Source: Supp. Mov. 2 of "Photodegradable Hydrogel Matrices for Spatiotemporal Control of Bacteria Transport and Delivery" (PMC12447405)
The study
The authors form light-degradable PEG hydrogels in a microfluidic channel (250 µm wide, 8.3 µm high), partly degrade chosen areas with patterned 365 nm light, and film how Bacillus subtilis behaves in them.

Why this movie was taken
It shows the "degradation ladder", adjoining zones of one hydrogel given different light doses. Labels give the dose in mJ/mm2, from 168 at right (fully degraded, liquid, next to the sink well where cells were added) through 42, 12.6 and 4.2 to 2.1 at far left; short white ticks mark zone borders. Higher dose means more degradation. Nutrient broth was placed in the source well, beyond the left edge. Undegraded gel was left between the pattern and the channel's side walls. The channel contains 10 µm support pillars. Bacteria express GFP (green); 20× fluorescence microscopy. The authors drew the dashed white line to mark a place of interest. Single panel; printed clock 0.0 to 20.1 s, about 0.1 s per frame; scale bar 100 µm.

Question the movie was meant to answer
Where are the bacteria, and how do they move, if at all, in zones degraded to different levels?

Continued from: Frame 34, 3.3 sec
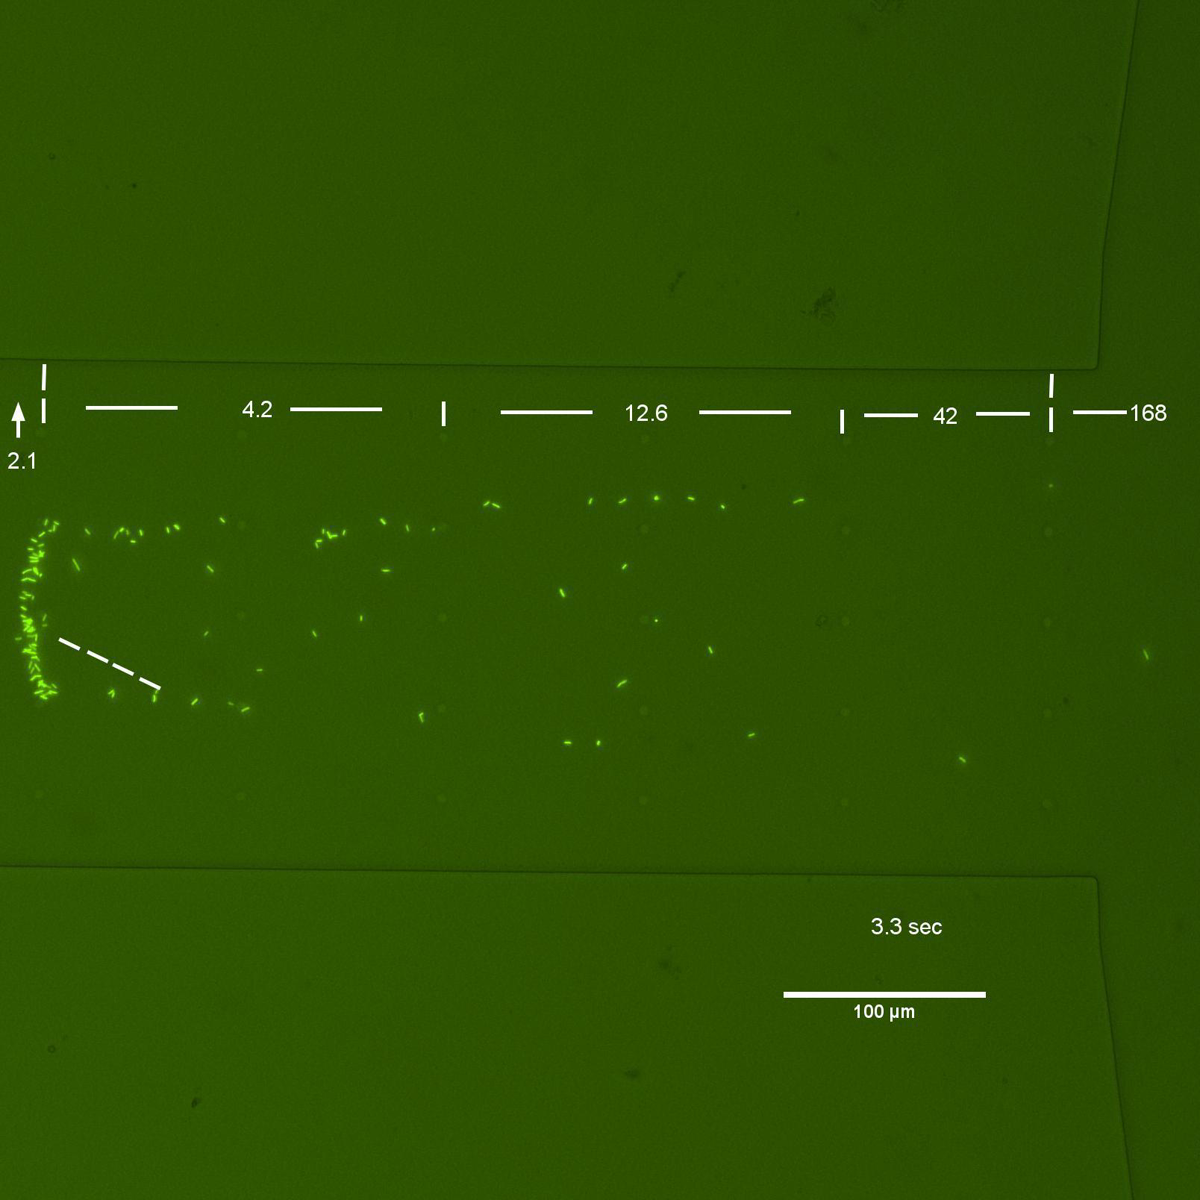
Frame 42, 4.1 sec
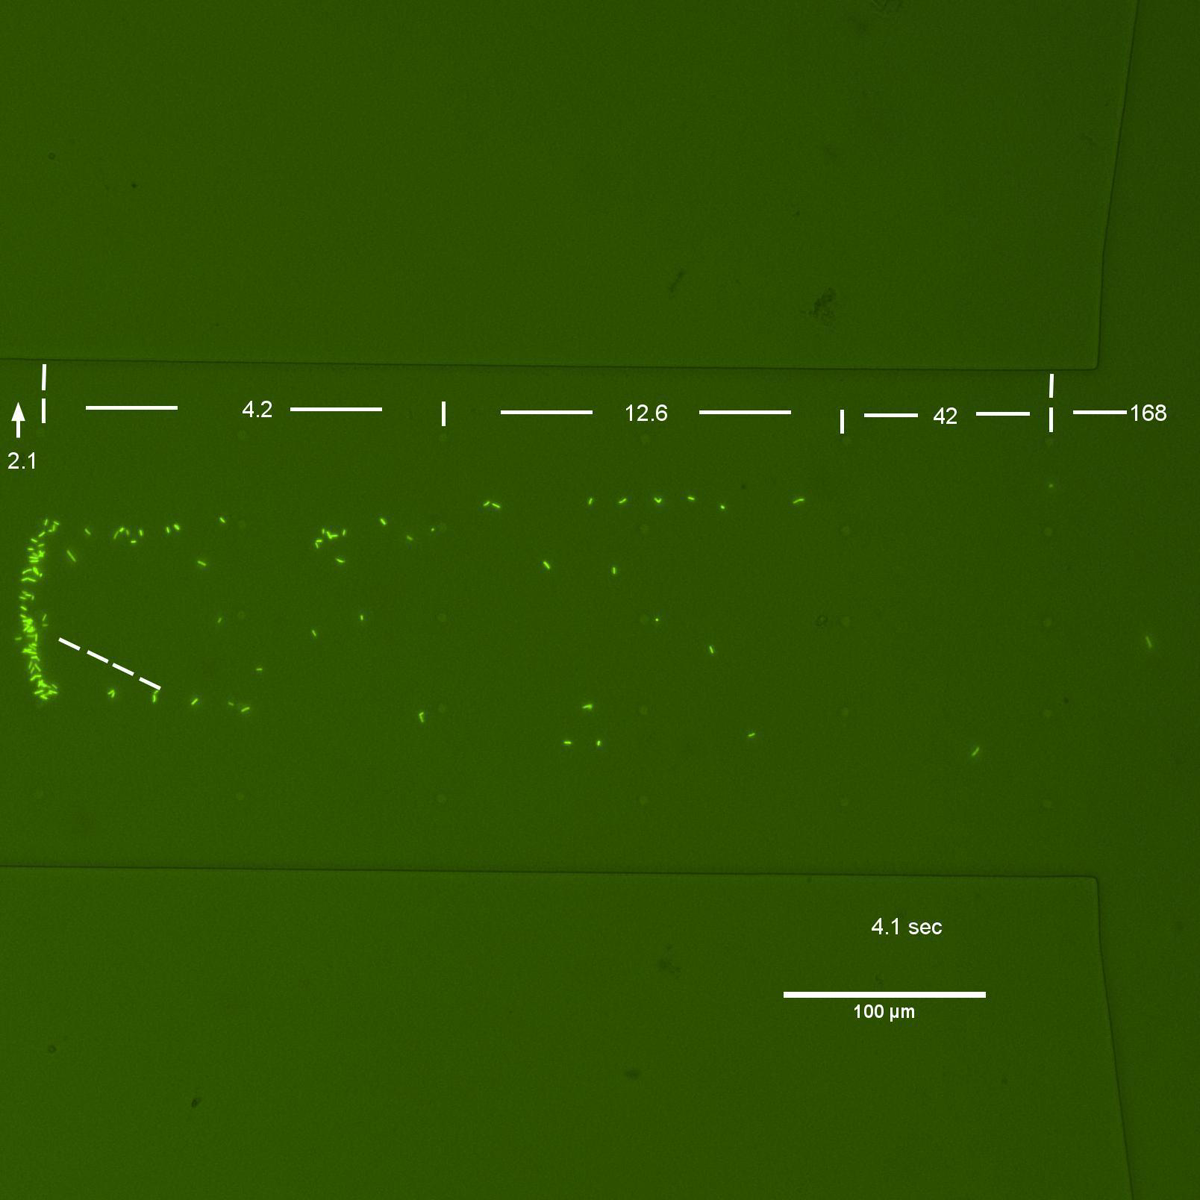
The 4.2 gel lets a fast swimmer keep its pace well beyond the border. The latest crosser runs another 22 µm at about 28 µm/s, reaching roughly 50 µm inside and closing on the clustered cells at the lane's side. Deeper in, the two creepers still make only about 6 µm/s along their long axes, and the sinkward cell covers 10 µm at 12 µm/s. So far, I have seen no 30 µm/s run in that deeper part, so resistance might still rise within the zone.

Slow travel is not confined to 4.2. In 12.6, a cell shifts 5-6 µm while its axis turns, whereas the diverging runners hold about 20 and 25 µm/s. The faster swings its rod sharply near the side at 4.0-4.1 s without stopping, perhaps beginning to reorient.

One side-lining cell in 4.2 slips 5 µm into the lane, again showing that side contact is not always capture. The cell in 42 swings its axis and moves 7 µm sinkward. The 2.1 gel still holds the band.

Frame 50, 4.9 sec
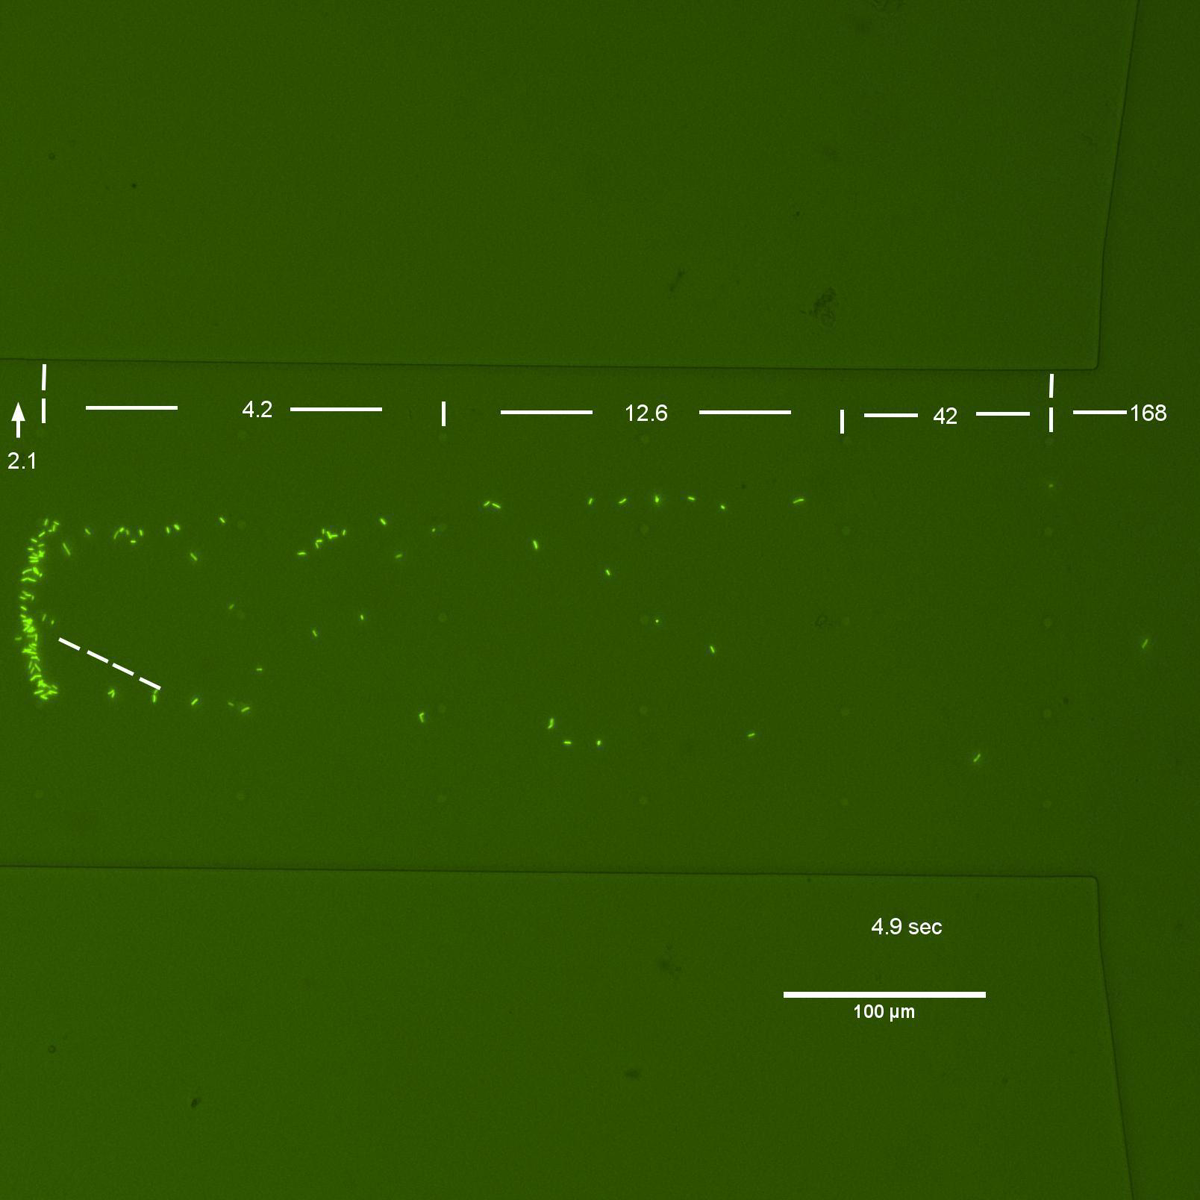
A swimmer can pass the lane's side without being caught. The latest crosser runs within several micrometres of the clustered cells in 4.2 and keeps going, 19 µm in this interval, reaching about 70 µm inside the zone. Its pace eases from 28 to about 24 µm/s, which may reflect rising resistance or drag near the firmer edge, but one cell cannot settle it.

Slow travel also occurs close to the 12.6 border: the cell that slipped off the side continues into the lane at 13 µm/s, so depth alone still fails to explain pace. The two creepers hold 5-6 µm/s and the sinkward cell 12 µm/s.

In 12.6, the runner I thought might be reorienting keeps its course at 25 µm/s while its rod swings repeatedly across its path. That is better read as body wobble, probably from a flagellar bundle pushing off-axis. Another cell there heads for the opposite side at 14 µm/s.

The cell in 168 rotates again with little net travel, and the 2.1 band does not advance.

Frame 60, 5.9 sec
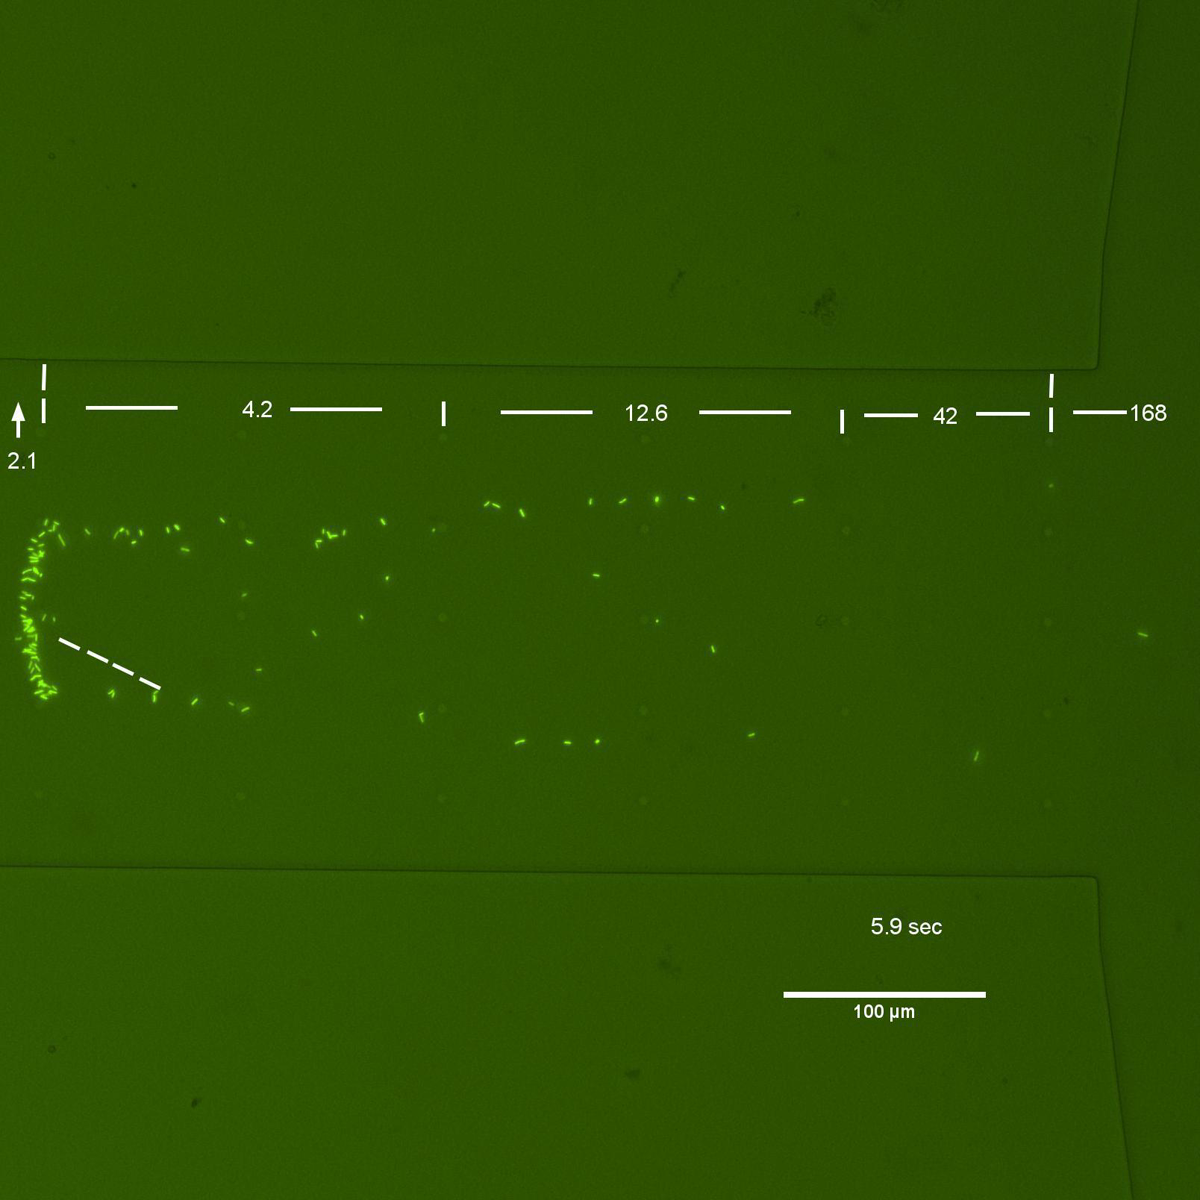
Near the middle of the 4.2 zone, two cells at the same depth now differ threefold, so dose and depth cannot set pace alone. The fast crosser travels another 26-27 µm at a nearly steady rate, reaching about 97 µm inside. The sinkward cell, also about 100 µm in, covers only 8-9 µm. The crosser's earlier easing to 24 µm/s therefore wasn't the start of progressive slowing. Patchy network or unequal motor output remain possible. The creepers, farther in, hold 5-6 µm/s, and two other mid-lane cells sit still.

In 12.6, the wobbling runner reaches the line of side-lining cells and slows, from about 25 µm/s in the first half-second to roughly 11 µm/s, its rod swinging to lie along the side. That fits a firmer margin that resists and deflects a swimmer, though a spontaneous reorientation could coincide. The other runner nears the opposite side at 17-18 µm/s.

The 168 cell rotates with about 5 µm of drift, the 42 cell barely moves, and the 2.1 band stays put.

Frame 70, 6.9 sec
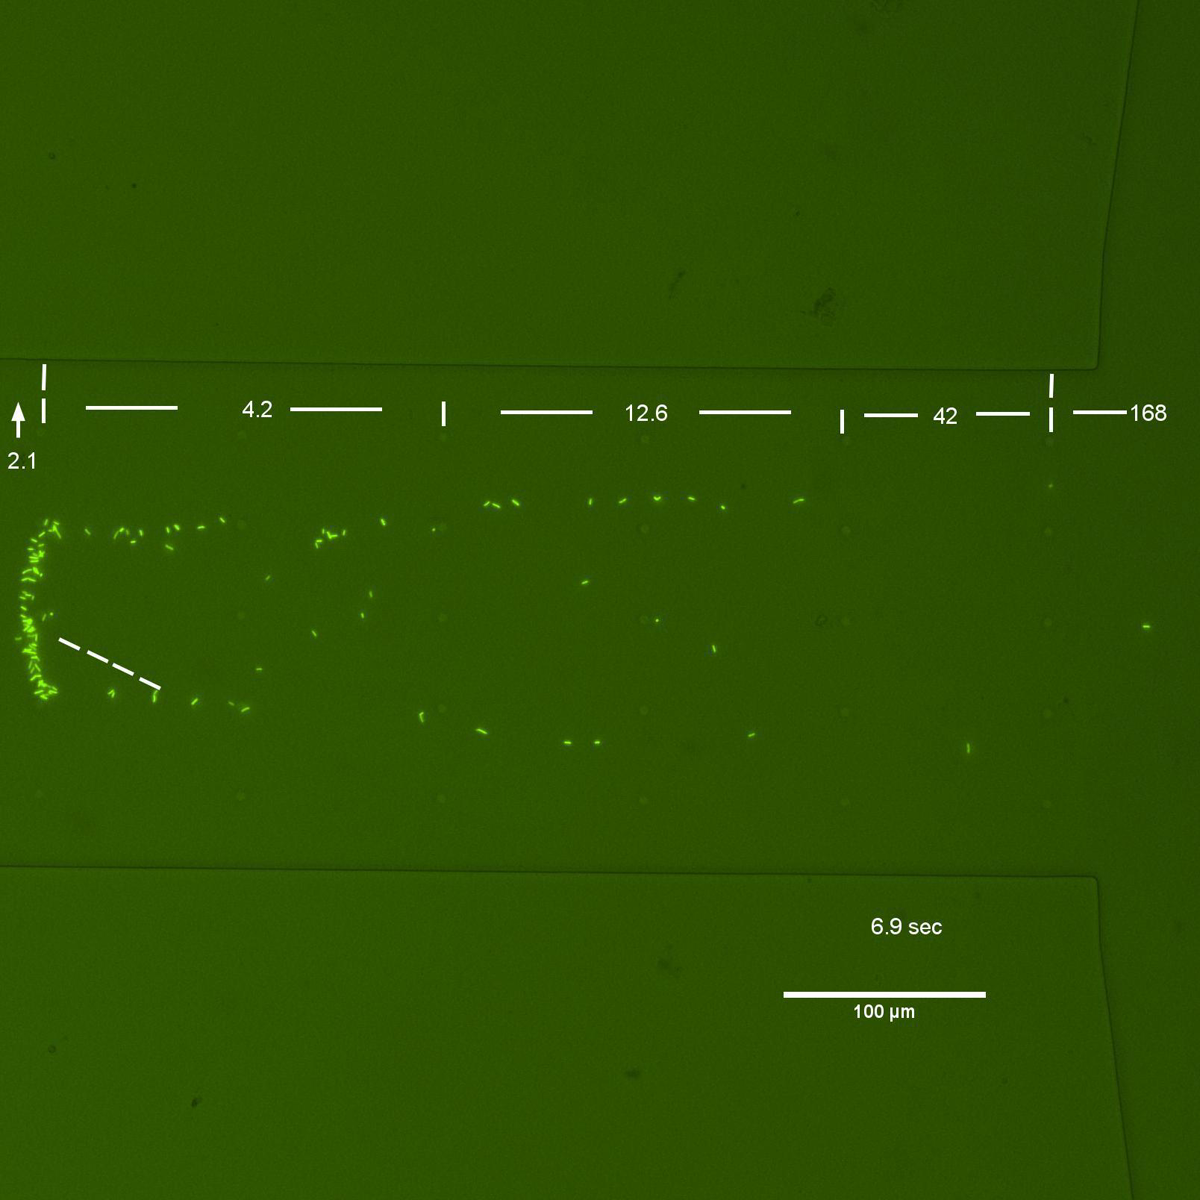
The lane's sides can steer swimmers as well as hold them. In 12.6, the wobbling runner that had slowed against the side creeps at roughly 8 µm/s until 6.4 s, then speeds up to about 30 µm/s, heading toward the source along the line where the lane narrows. The other runner nearly stops at the opposite side by about 6.1 s, then edges along it at only 3-4 µm/s toward two stationary cells. Angle of contact or local gel firmness could decide between gliding and near-arrest, as could flagellar behaviour.

In 4.2, the fast crosser likewise follows the side, passing a stationary cell at about 6.4 s and reaching about 120 µm inside at a steady 24-25 µm/s. It closes to within 20 µm of a creeping cell that makes only 8 µm/s, so even deep in 4.2 pace varies sharply between neighbours. The sinkward cell covers 14 µm, and the cell that slipped off the side 11 µm.

The other creeper, a long cell, arrives at the packed band at about 6.3 s and is pushing in among the cells at its corner. The band thus takes in a slow arrival, yet its front does not move into 2.1. The 42 and 168 cells drift about 5 µm each.

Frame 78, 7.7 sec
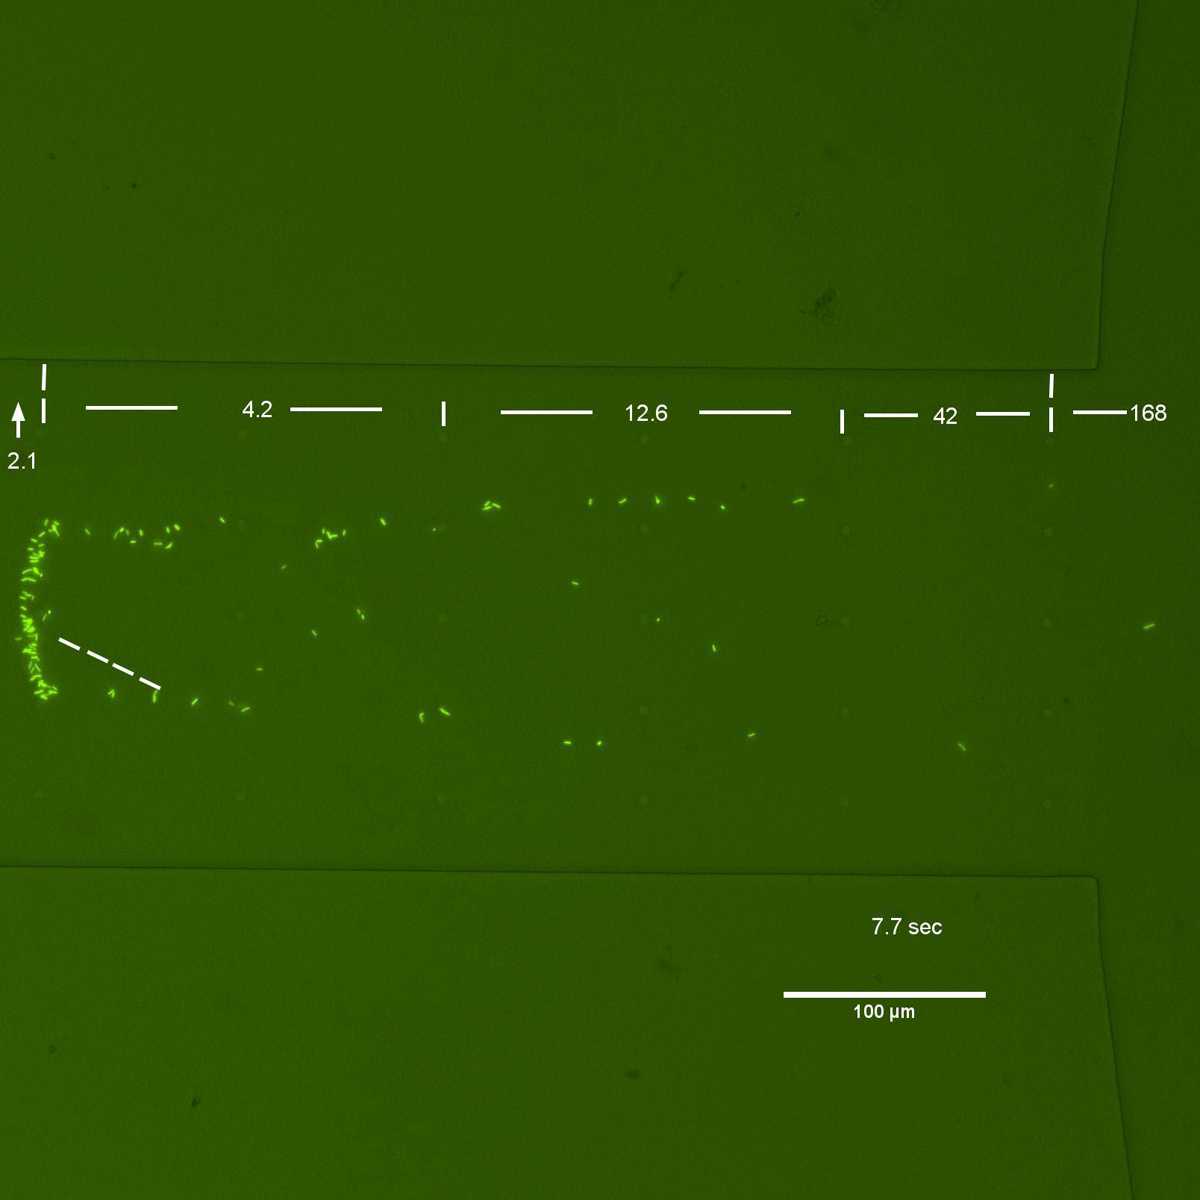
Contact with the firmer margins doesn't end motility. The 12.6 runner that had almost stopped at the lane's side makes only about 2 µm until 7.4 s, then slides some 12 µm along it in 0.3 s, at roughly 40 µm/s. By 7.7 s it has passed over or beside one stationary neighbour and overlaps the second; neither is displaced. A swimmer can therefore go from near-arrest to full speed within a few tenths of a second, as if freed from a snag. On the opposite side the wobbling runner follows the narrowing margin at a steady 26 µm/s, covering 21 µm and reaching the 4.2 border, which supports steering without capture.

Deep in 4.2, the fast crosser covers another 20 µm at about 25 µm/s and comes alongside the creeper; its smooth track through the encounter makes the identity fairly secure. It is now about 137 µm inside without slowing. The cell that slipped off the side advances 11 µm and meets a still cell; the sinkward cell keeps 12 µm/s.

The long creeper settles fully into the corner of the 2.1 band, which does not advance. The 42 cell swings its axis with about 3 µm of drift.

